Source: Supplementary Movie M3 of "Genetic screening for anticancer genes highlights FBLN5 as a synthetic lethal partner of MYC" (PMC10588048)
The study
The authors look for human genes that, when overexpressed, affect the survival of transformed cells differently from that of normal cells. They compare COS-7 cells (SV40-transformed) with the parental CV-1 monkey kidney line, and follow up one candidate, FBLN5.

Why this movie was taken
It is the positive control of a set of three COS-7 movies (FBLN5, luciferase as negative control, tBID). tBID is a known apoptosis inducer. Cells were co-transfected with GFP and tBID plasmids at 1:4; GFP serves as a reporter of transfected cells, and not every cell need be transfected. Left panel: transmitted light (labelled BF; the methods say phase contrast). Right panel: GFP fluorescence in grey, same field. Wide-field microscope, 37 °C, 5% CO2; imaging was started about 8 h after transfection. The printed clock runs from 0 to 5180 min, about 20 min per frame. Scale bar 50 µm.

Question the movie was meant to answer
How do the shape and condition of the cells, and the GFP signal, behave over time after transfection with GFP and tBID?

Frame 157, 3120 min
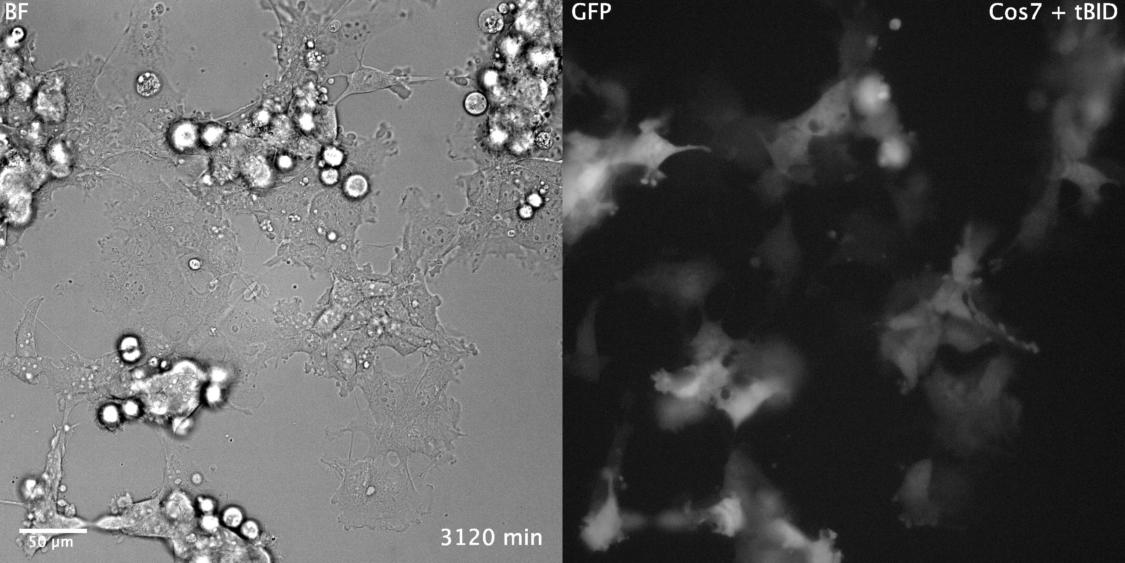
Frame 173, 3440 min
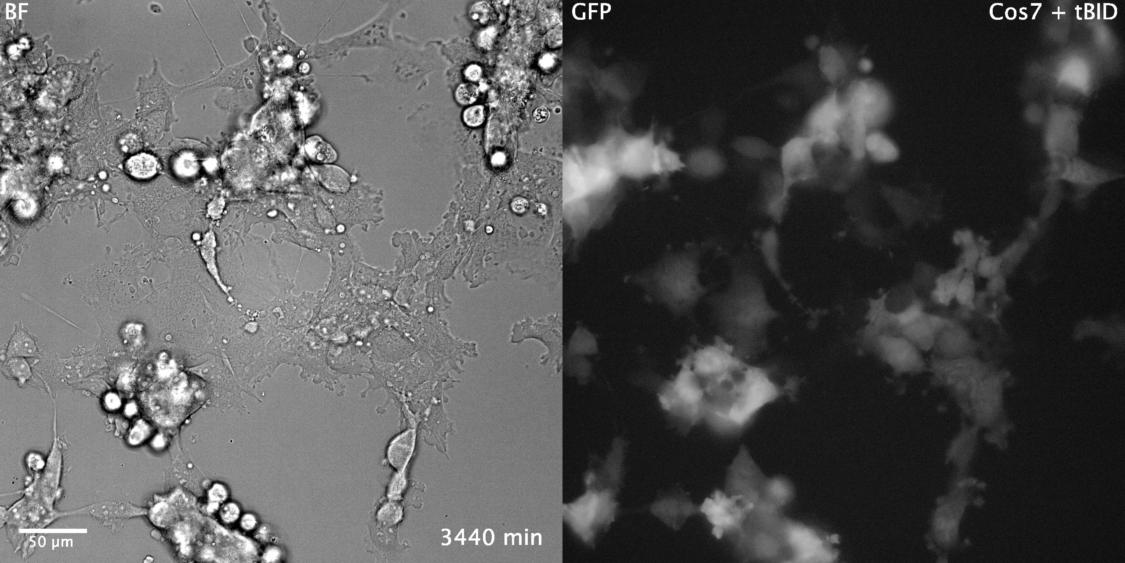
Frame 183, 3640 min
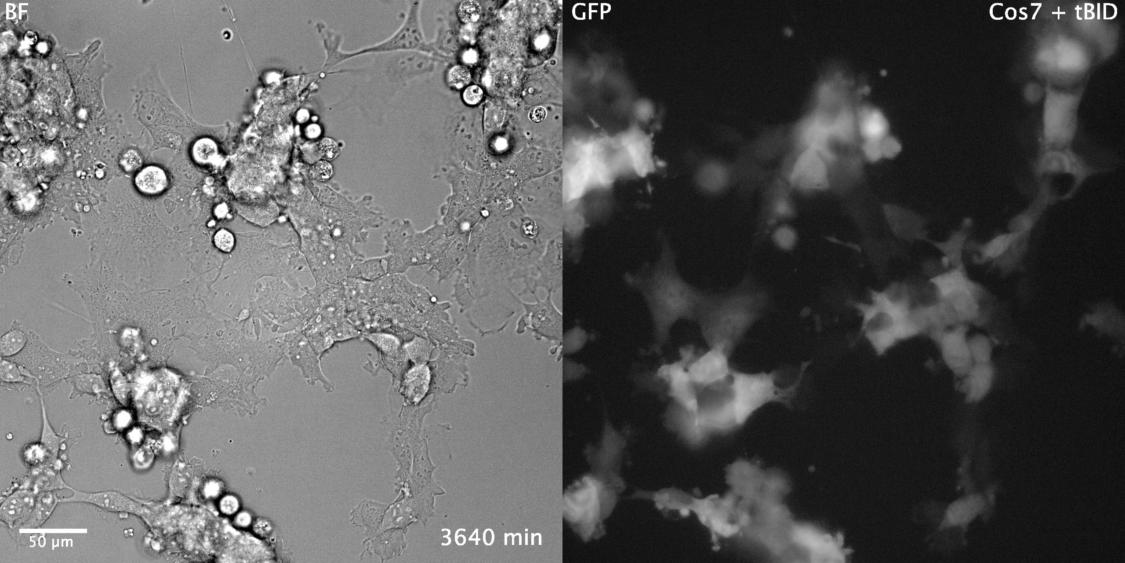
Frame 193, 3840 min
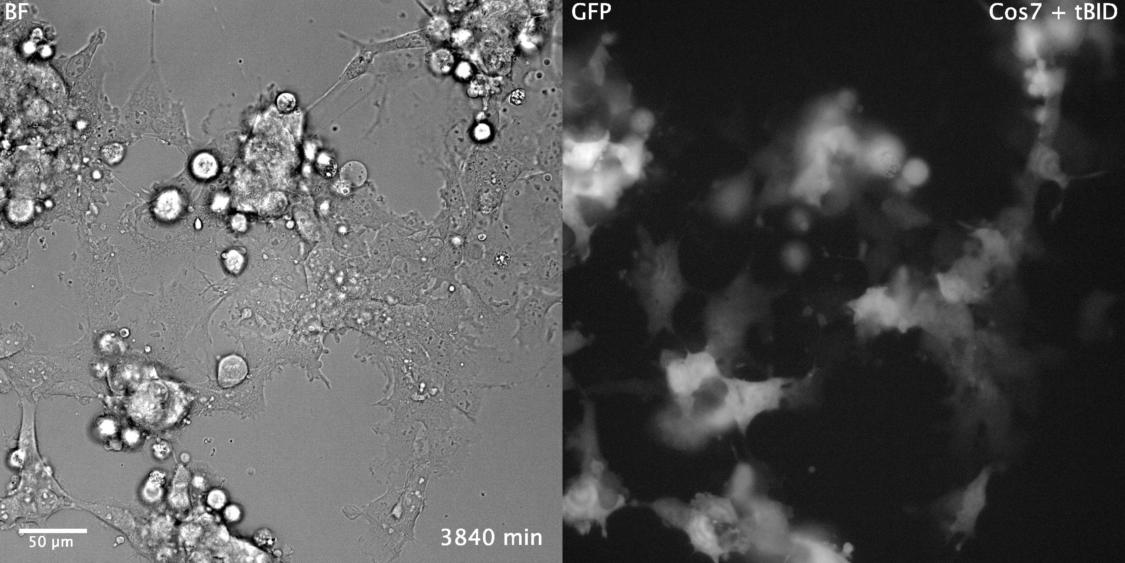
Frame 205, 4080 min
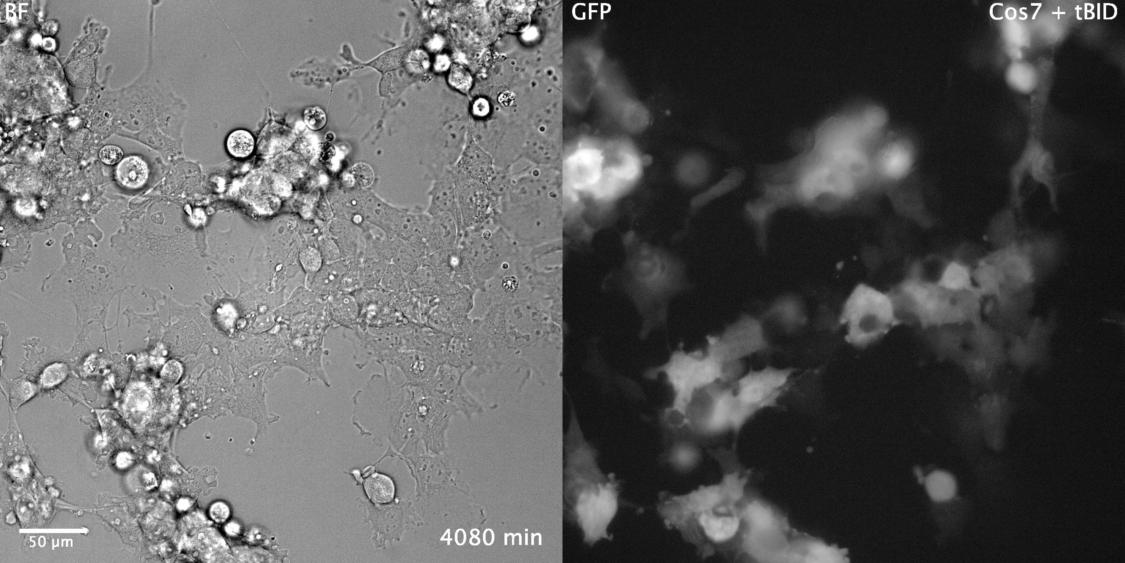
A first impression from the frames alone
Possible sister cells with opposite fates: one divides while the other blebs about 28 h after they were born. Seen: a faint expresser divides at about 2720-2780 min, and two dim GFP-positive cells then occupy the gap through 3100, 3440 and 3840 min. The one on the left-clump side stays isolated, becomes a spindle at 4440 and divides at 4460-4480. The other appears to merge with the top of the lower clump by about 3980-4280. An expresser at that clump top turns ragged at 4480-4500 and is lobed by 4580. Inference: if the clump-top cell is the second daughter, two sisters with similar inherited plasmid and protein reached opposite fates within about 2 h of each other. Sister cells are known to start with similar apoptotic machinery and drift apart. A dose-only account of tBID killing would then be incomplete, and position (isolated and spread versus piled on a clump) becomes a candidate determinant. The second track is uncertain where cells overlap.

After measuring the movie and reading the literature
One sister cell divides, the other probably dies
In one pair of faintly labelled sister cells, one divided about 28 hours after birth while a cell that is probably its sister, lying on a cell clump, rounded up at the same time, broke into blebs and did not recover.

This is one sister pair, and the link to the dying cell is probable, not proven. No chromatin, caspase or tBID signal exists here, so mitosis, apoptosis and cause are untested in B.

A dim GFP-positive cell divides between 2760 and 2780 min, giving daughters A and B. A stays spread, rounds at frames 222-224 and is a two-cell figure at 225. B touches the lower clump at 155-161, where bright cells overlap it, is then a distinct dim cell to about 203, condenses, and lies on the clump top by 212-219. In ten frames mean grey B/A is 0.96-1.18; summed ratios were 1.07-1.87 because masks leaked, and the display is log10, so equal dose is not shown.

At 222-224 a large smooth sphere stands in B's place, in the frames in which A rounds. It collapses at 225, is a bleb cluster at 226, and becomes refractile bodies that last to the end, about 11 h. Recovery after mitotic blebbing is therefore unlikely. Two results weaken the mitotic reading: B had condensed well before, while A had not, and GFP at B's site rose only from 97 to 114 as A's rose from 68 to 106.

Elsewhere in the movie another dim expresser divides at 168 and both daughters bleb within about an hour and stay refractile. That pair is concordant. So 1 of 2 followed pairs is discordant; 1 of 4 clear divisions is followed early by death, with B a possible fifth. A's daughters were not followed to a secure end; the lower one may have been lost. One clump-top division in luciferase flattened again, but its daughters were not tracked.

I put 70% on B being the sister that died, 50% on death at its own mitosis, 20% on an identity swap and 20% on death from interphase. The first reader's point about position is not shown: contact, chance and dose cannot be separated with one pair.

Fig 3 and the text give population death with tBID and no lineage; the supplement only adds movie legends. The nearest paper opened, PMC6299096, already reports correlated sister timing and includes discordant pairs; mitotic priming through Bid is known (PMC7567853). What is left is one probable example in COS-7 under GFP plus tBID. Markers for chromatin and caspase, with death timed from mitosis in tBID and luciferase, would settle it.

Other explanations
1. Identity swap in an overlap (155-161 or 212-224): about 20%. For: bright neighbours, no nuclear marker, B-site GFP barely changes on rounding. Against: distinct dim tone from 162 to 219, similar mean grey.
2. B is the sister but died from interphase; its roundness is apoptotic: about 20%. For: B was condensed from 204-211; no plate or clear cleavage seen; the lobe at 225 is ambiguous. Against: large smooth sphere in the same frames as A's rounding.
3. Mitotic blebbing followed by respreading (the reader's refuter): about 5%. Against: refractile bodies to 260. For: spread GFP at the clump top after 244; I assign it to A's lower daughter arriving at 228-238, which is inferred.
4. Remaining about 5%: other readings, e.g. GFP of a neighbour overlying an unlabelled dying cell.
Separate question, cause: clump contact, chance and unequal tBID cannot be told apart with one pair. GFP is a proxy from another plasmid and display is log10. A's daughters' survival is also not shown: the lower one shrinks to a remnant by 236-238 and either crawled onto the clump or was lost.

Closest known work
Nearest: PMC6299096 (opened): sister division times (0.73) and death times under cisplatin (0.64) are correlated, fates mostly similar, not due to proximity; concordant and discordant pairs are modelled. Same: in-step sisters and discordant pairs. Differs: drug, cell line, no tBID.
PMC6303304 (opened): sister cycle lengths correlated (0.85), death times too; vincristine death depends on cycle phase. Differs: no BH3-only expression.
PMC7567853 (opened): cells are primed for apoptosis in mitosis; Bid phosphorylation raises it; priming falls at anaphase. Differs: full-length Bid, no sister pairs.
PMC10764939 (opened): BCL-XL and BCL2 restrain apoptosis in unperturbed cycle and mitotic arrest.
Spencer et al. 2009: memory only; the id I tried (PMC2858974) was not in the open collection.
Left as new: only one probable example in COS-7 with GFP plus tBID.

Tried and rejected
Integrated GFP per sister: masks leak into clump and neighbours (frames 140, 171, 172, 198 failed outright). GFP at B's site as a sign of rounding: rose only 97 to 114, so not used. Bright-spot count: contaminated by other refractile bodies before 226. Position as the cause: not supported by one pair. Searches for sister divergence in TRAIL or tBID did not return Spencer 2009. A count of deaths after division was not made.

